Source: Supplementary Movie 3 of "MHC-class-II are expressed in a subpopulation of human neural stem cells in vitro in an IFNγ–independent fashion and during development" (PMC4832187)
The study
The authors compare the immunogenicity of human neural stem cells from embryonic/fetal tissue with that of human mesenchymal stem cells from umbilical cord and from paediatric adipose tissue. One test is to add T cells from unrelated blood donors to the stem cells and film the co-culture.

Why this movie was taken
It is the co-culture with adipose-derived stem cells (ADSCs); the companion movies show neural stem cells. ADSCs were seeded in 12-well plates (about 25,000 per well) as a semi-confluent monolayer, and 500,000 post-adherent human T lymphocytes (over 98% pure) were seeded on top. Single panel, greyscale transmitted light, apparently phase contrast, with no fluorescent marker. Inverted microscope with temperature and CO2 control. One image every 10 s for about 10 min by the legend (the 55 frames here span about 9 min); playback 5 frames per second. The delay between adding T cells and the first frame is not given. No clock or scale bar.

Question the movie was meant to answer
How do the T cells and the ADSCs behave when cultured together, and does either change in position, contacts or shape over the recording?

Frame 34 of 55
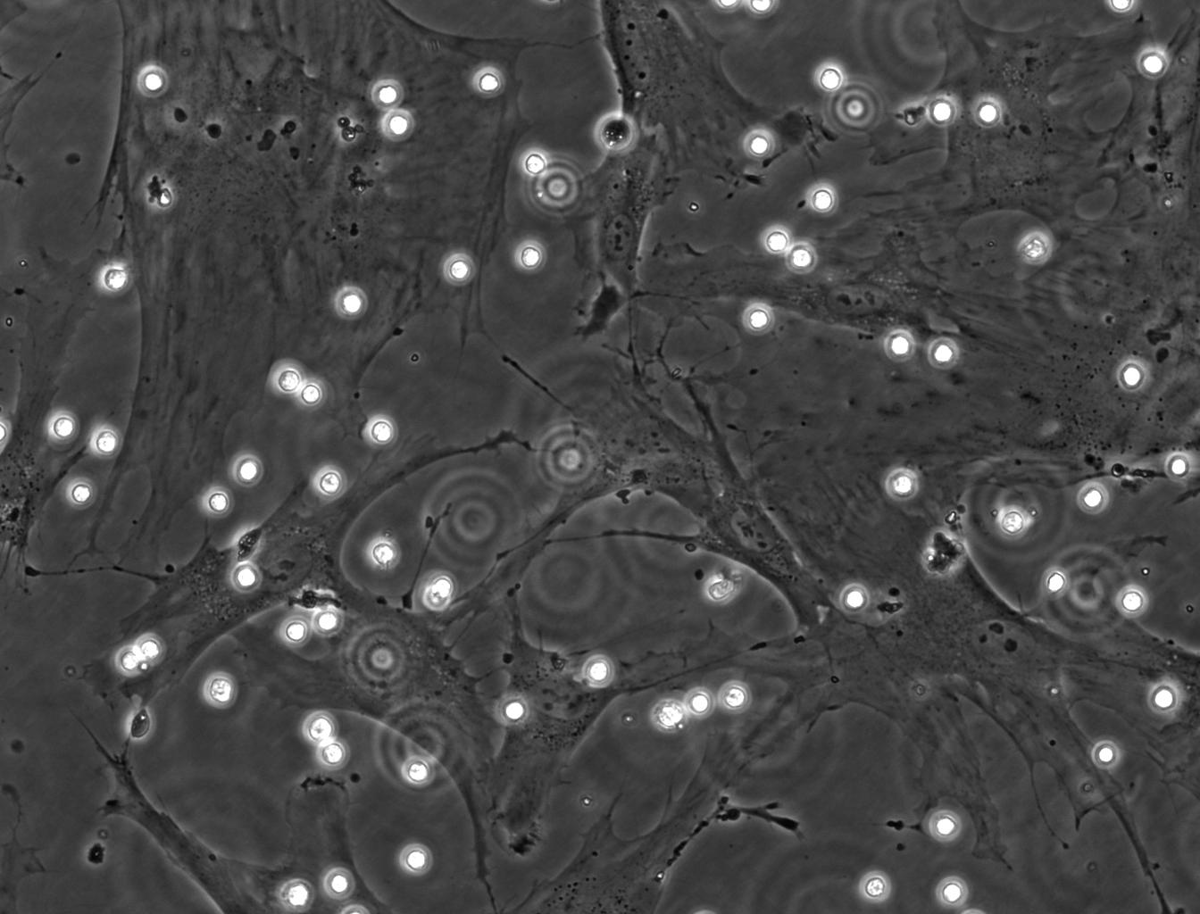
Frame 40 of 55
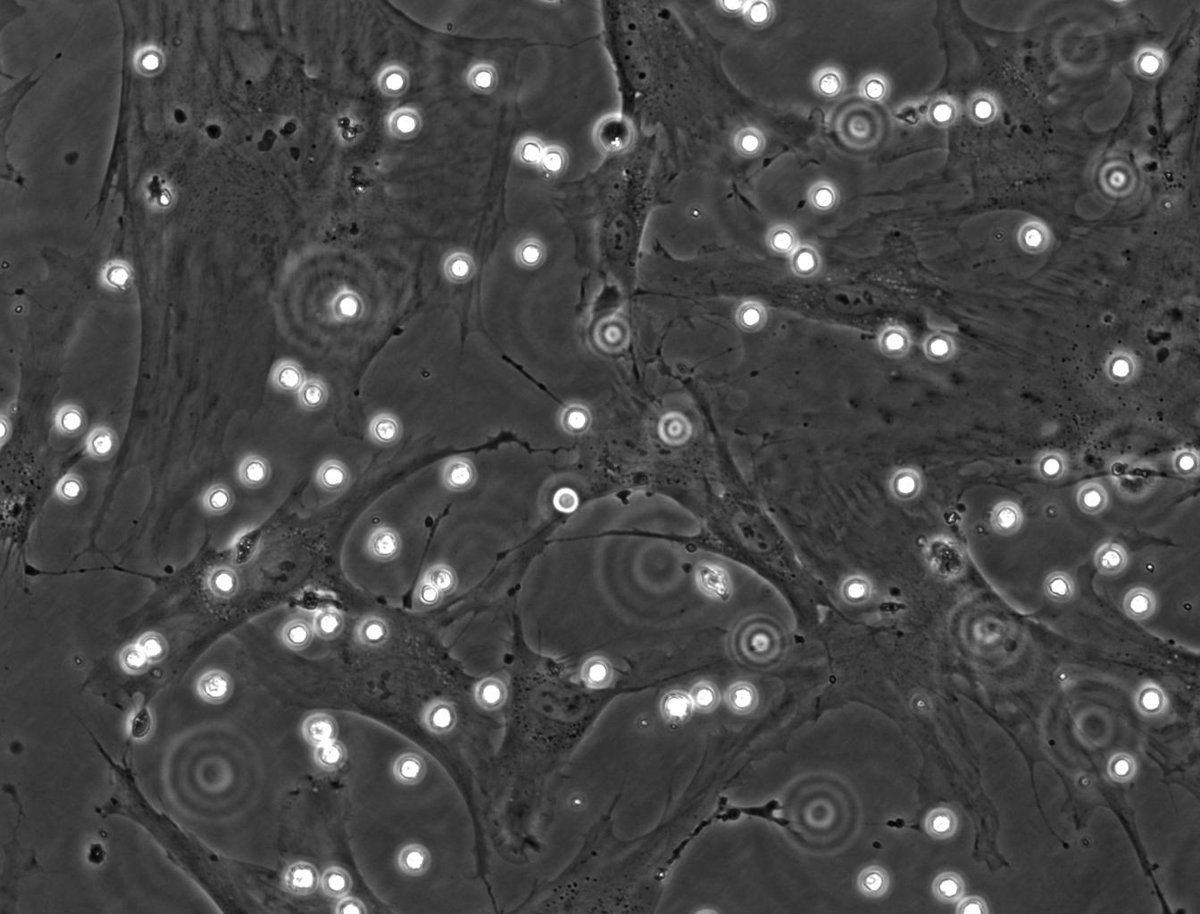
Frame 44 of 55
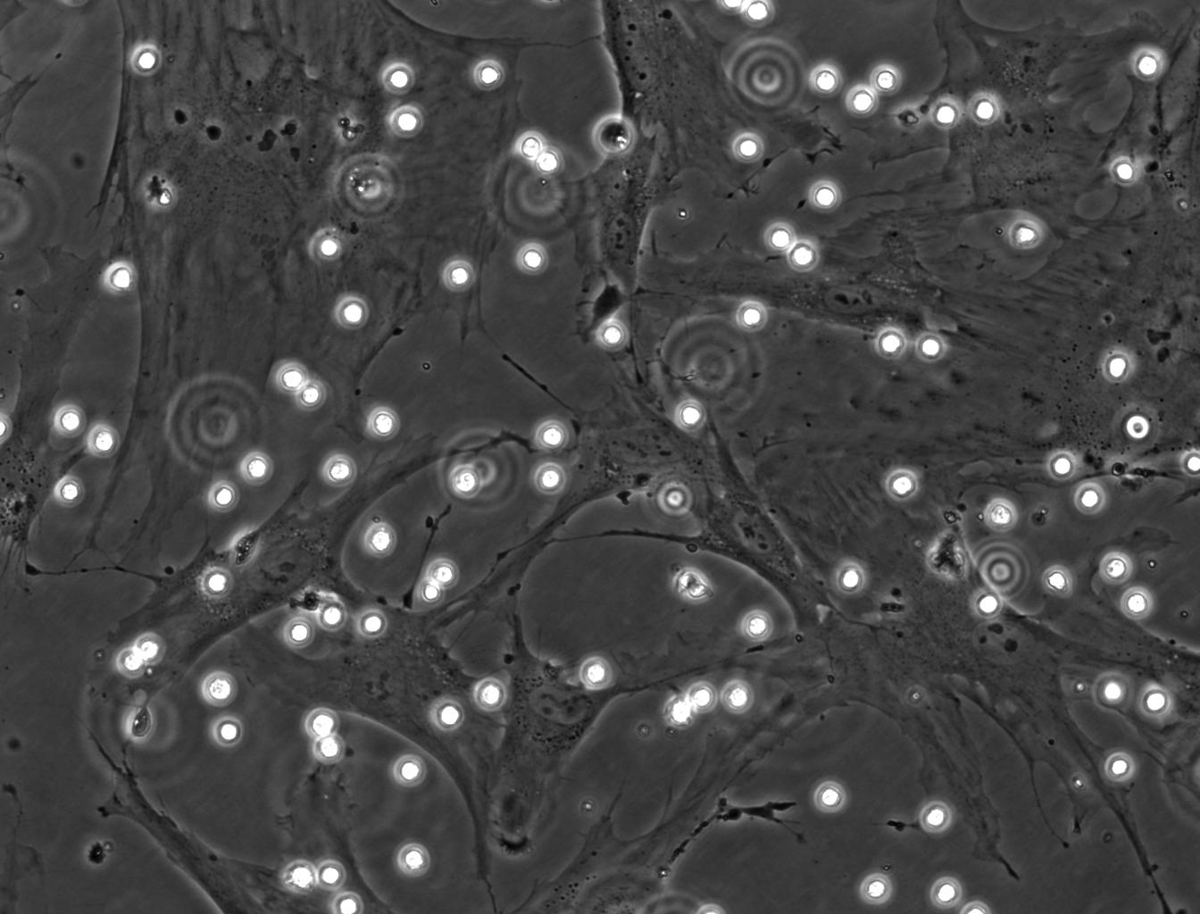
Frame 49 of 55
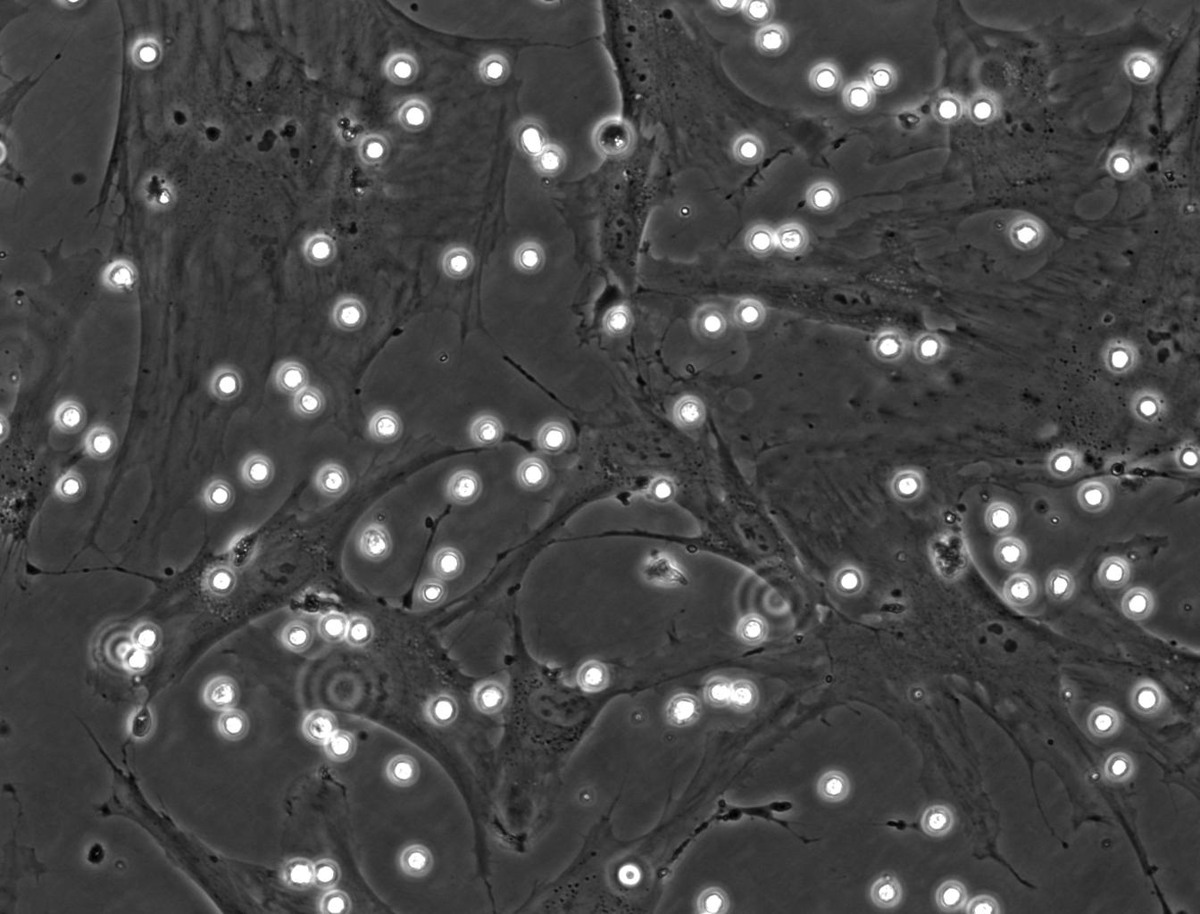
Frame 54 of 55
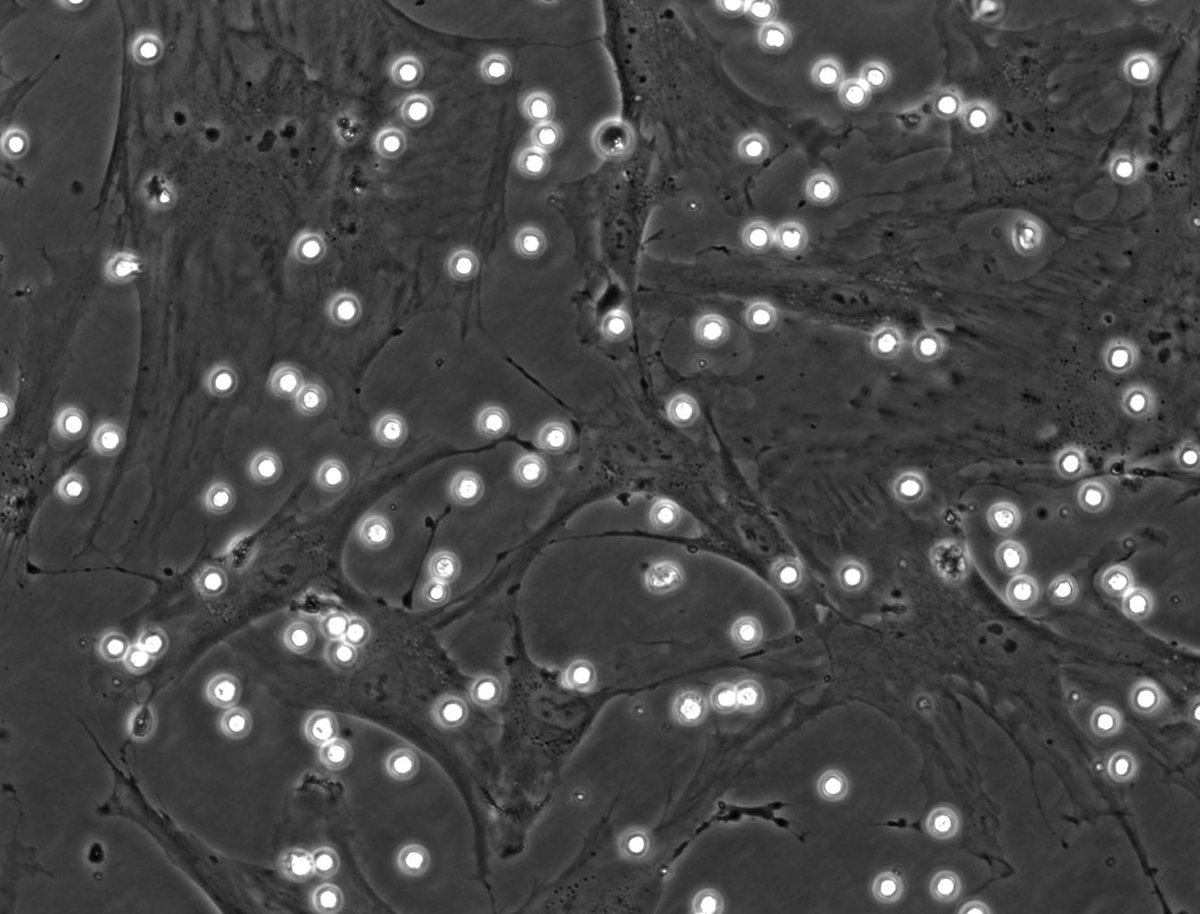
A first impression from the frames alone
Most T cells that lose their round shape lie over bare substrate, not on stem cells. Seen: three of the clearest shape-changers (the crawler, its mottled neighbour and the upper-right angular cell) lie largely over gaps, while most T cells on stem-cell bodies stay round. The main exception is the tip-bearing cell at the left stem cell's margin. Inference: serum- or matrix-coated plastic may allow more spreading than the stem-cell surface, or the stem-cell surface may be poorly adhesive or locally quieting. This is the reverse of what contact-triggered recognition would predict. The sample is very small, and shape changes are easier to see over gaps.

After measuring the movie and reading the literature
T-cell shape change over gaps is unproven
Five of seven T cells seen changing shape lay on bare plastic and none lay squarely on a stem cell, but half of all the T cells had landed on plastic and cells on the two surfaces look optically different, so a real surface effect is neither shown nor excluded.

The decisive tests could not be run: this is one field, with no plastic-only control, focus stack or formally blind scoring, and a brightness-matched comparison had too few cells. So the cause is untested.

T cells dropped onto a half-covered dish of adipose stem cells can land on a cell, its edge or bare plastic. The first reader noticed that the few that stop being round lie mostly over plastic. The individual cells are as described: a crawler in the central gap that lands round and deforms at frame 34, an angular cell in a small upper-right gap, mottled cells in the left and lower gaps and a tip-bearing cell at a stem-cell margin.

The missing part was the denominator. Of 96 tracked T cells, 49 lie on gaps, 20 on edges and 27 on bodies; five, two and none deform by eye. The direction agrees with the reader, but chance would give it fairly often (p=0.15 gap against body; 0.24 for five of seven in gaps). Zero of 27 does not exclude a moderate effect.

An automated outline score favours the reader: it is more irregular on gaps at all thresholds, even without the named cells (p=0.001) and after adjustment for sharpness (p 0.002-0.008). I do not accept it as proof. Cells on bodies have a sharper core edge and a darker surrounding ring, and only three to five cells per group overlap in sharpness, where the difference is not significant. My optical account is also incomplete: sharpness does not predict the score within body cells, and the saturated fraction is not clearly different. Flattening could itself lower sharpness.

Exceptions narrow the claim. In frame 1, out of sequence, two of seven irregular objects picked by eye lie on stem-cell bodies; one may be debris, and the other five agree with the reader. In Movie 1 at least two polarised cells appear to cross neural stem-cell lamellae, without a denominator. Movie 2 agrees weakly but is nearly all plastic.

The paper reports no T-cell response to these stem cells and does not score T-cell shape by substrate. The nearest paper opened, PMC3428288, scores T-cell polarisation on ICAM-1 without stem cells.

The likeliest reading, about 60%, is ordinary: a motile minority deforms where it lands, gaps hold half the cells, and shapes show better there. Plastic-favoured spreading remains possible, at about 25%.

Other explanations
1) Protein-coated plastic promotes spreading (about 25%). For: 0/27 on bodies, outline score, crawlers on plastic in Movies 1-2. Against: cell counts not significant (p=0.15, 0.44); exceptions on cells. No plastic-only control.
2) ADSC surface fails to support or quiets shape change (about 10%). For: the same 0/27. Against: frame-1 exception; body displacement not lower. Not separable from rival 1 here.
3) Contaminating monocytes or granulocytes that prefer plastic (about 5%). For: cells are >98%, not 100%, pure and few deform. Against: no marker, so untested.

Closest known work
Nearest opened: PMC3428288 (passages): activated human T cells on ICAM-1 surfaces scored as polarised motile, tethered or arrested. Same: mixed T-cell shape behaviour on an artificial surface. Differs: defined ligand, activated cells, no stem cells. PMC3878567 (opened passages): phase-bright lymphocytes above and phase-dark below endothelium; same caution that height changes appearance, different question. PMC4832187 (source, opened passages): same movies, no substrate score. Abstract only: PMC10557721, T-cell contact guidance; PMC4676115, MSC effects on T-cell adhesion molecules. Left as new: only an unproven gap-versus-ADSC difference in one field. No direct equivalent was found by title/abstract search.

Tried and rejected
Texture gap mask missed small gaps and margins; replaced by sorting by eye. First outline score was contaminated by clusters; repeated with isolation limits and four thresholds, which reduced but did not remove it. Rank regression keeps a substrate term (p 0.002-0.008), not accepted as proof because sharpness ranges barely overlap. Movie 1 body mask covered only 7% of the field. The single label 'artefact' means the most likely account is base rate plus detectability; it is not demonstrated.

